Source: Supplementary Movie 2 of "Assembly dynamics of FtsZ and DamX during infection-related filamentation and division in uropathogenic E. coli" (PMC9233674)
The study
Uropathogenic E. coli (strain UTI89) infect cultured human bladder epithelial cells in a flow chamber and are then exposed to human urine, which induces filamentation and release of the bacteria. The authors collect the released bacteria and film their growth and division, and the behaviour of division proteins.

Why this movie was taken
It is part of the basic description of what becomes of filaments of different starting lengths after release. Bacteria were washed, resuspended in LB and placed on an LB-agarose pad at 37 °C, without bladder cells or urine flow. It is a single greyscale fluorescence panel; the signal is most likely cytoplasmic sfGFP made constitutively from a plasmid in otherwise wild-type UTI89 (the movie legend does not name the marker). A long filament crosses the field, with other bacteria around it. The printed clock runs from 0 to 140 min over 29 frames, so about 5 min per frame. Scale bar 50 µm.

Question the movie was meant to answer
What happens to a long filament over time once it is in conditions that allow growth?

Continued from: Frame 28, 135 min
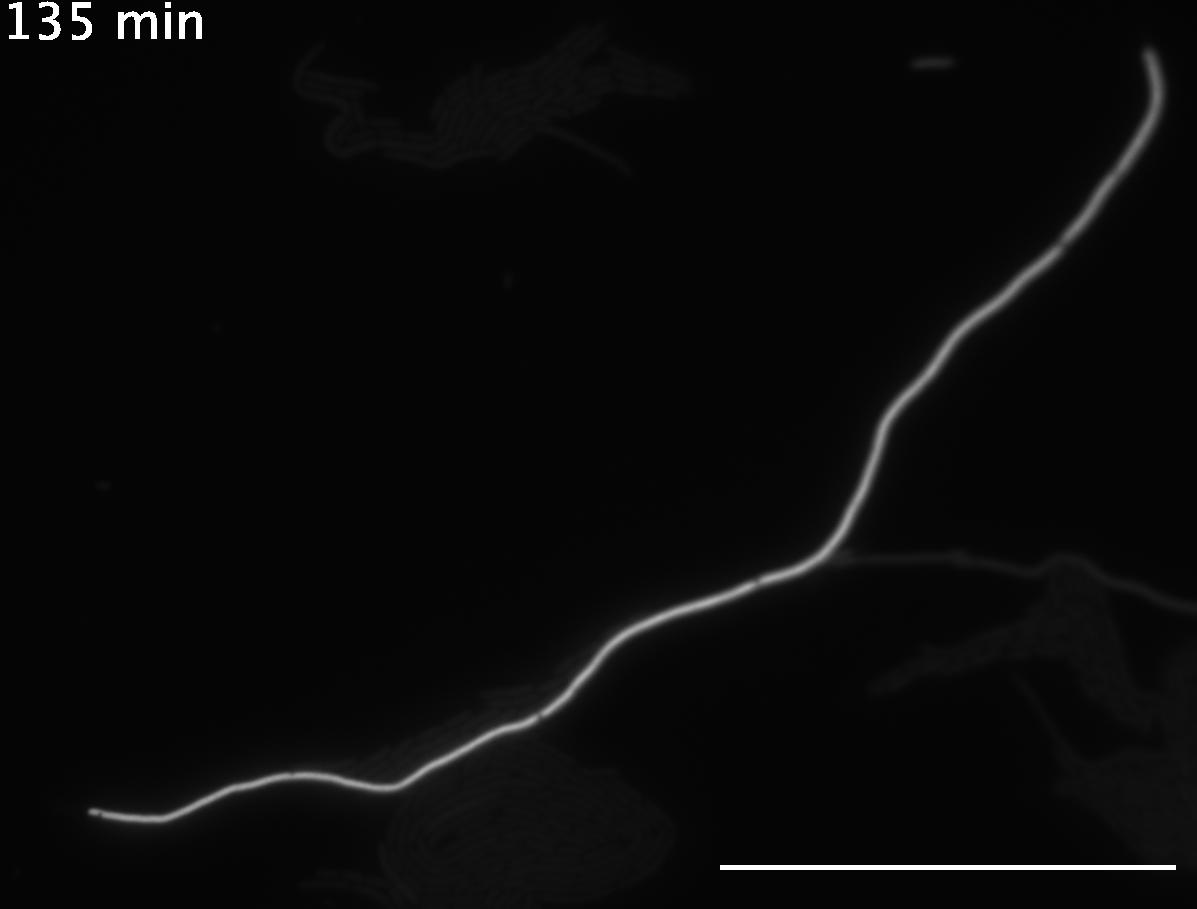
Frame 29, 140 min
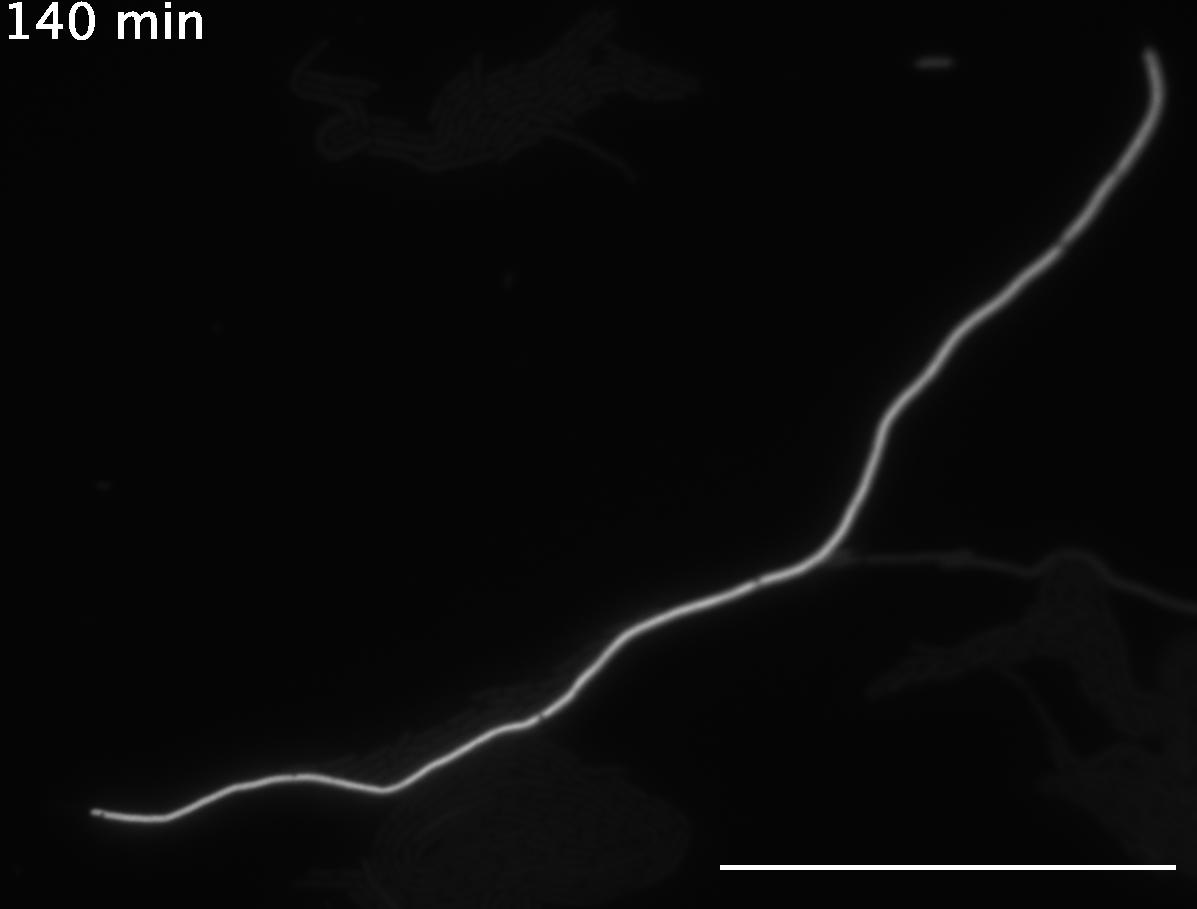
The long filament ends the movie as it began, about 160 µm of unbroken cell that has neither elongated nor divided in 140 min, and its neighbours are still reshaping it. The former coil spreads from about 32 to 35 µm as its daughters keep adding wall. The filament's bend between this colony and the stacked rods sharpens slightly, while the near pole creeps inward by less than 0.5 µm, as passive bending predicts. The dips hold their places along the body and do not deepen, so there is no sign of late septation.

In the filament that resumed its advance, the step seen at 135 min persists and now looks like a short overlap, supporting a first division, and its arch over the colony beneath broadens. The tip piece of the burst filament stays short and bright, not growing.

Filaments in the same field that resumed growth mostly divided at several sites, so LB allows recovery, but one grew without splitting up and burst, so resuming growth does not guarantee survival. The long filament probably lost viability or became dormant before or during transfer; retained fluorescence cannot separate these, and one cell cannot show that extreme length is the cause.

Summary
UPEC filaments reverse when FtsZ-based division catches up with continuing wall growth; here FtsZ itself was not imaged. The field shows three fates. Most bacteria recovered: short rods divided within the first 15 min, and shorter filaments elongated first, then split at several sites from about 60–75 min, became chains of short cells by 95 min and microcolonies by 115–140 min. Their signal faded, probably by dilution through growth plus bleaching.

One filament grew but did not recover. It elongated from roughly 30 to 43 µm between 35 and 55 min, kept growing, buckled, swelled to about 2 µm wide by 110 min and burst by 115 min.

The main filament, about 160 µm long, neither elongated nor separated in 140 min and kept most of its fluorescence. From about 100 min, growing neighbours bent it passively without breaking it.

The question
For this filament the answer is clear within 140 min: it stays a single, non-growing body while its neighbours grow and divide, as the 0, 75 and 140 min frames show. The authors list it as non-viable. For long filaments in general, the movie answers only partly. Filaments do revert by dividing at multiple sites (75 and 115 min), including the coil, which had at least 50 µm of visible body when it first split, so the medium supports recovery and that length does not prevent it. Others can resume growth and still lyse (110–115 min). One arrested cell cannot show that extreme length causes arrest. This recording alone leaves death, injury during infection or collection, dormancy and a lag beyond 140 min possible. Retained cytoplasmic fluorescence argues against lysis but does not establish viability.

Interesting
The main filament has narrow signal dips yet bends as one body. They could be stalled or completed septa whose walls never separated; partial septa were reported in such filaments before [PMC4981707]. Most hold position, but the one on the arm opposite the microcolonies moves about 2 µm toward its pole in the first hour, mostly by 35 min, while the whole cell shortens by about 1%. Local contraction of a failing segment is one guess. Confidence is high for the shift and low for its cause; membrane dye, FtsZ labelling and photobleaching across a dip would test whether compartments are closed.

The burst filament left a 4–5 µm tip piece that did not grow from 115 to 140 min yet brightened by more than half. A septum probably sealed it before the rupture. Confidence is high for lysis, which the brightfield recording of the same field confirms (Supplementary Movie 1), and low for whether the piece is alive; propidium iodide and longer imaging would test that.

Another filament's tip advanced about 23 µm between 35 and 75 min, slowed until about 105 min while brightening by nearly half from 70 min, then advanced again, dimmed and probably divided near 135 min. Growth may have paused while fluorescent protein was still made. Confidence is moderate, because most of it lies outside the field; wider fields with a fluorescent D-amino acid would measure wall synthesis directly.

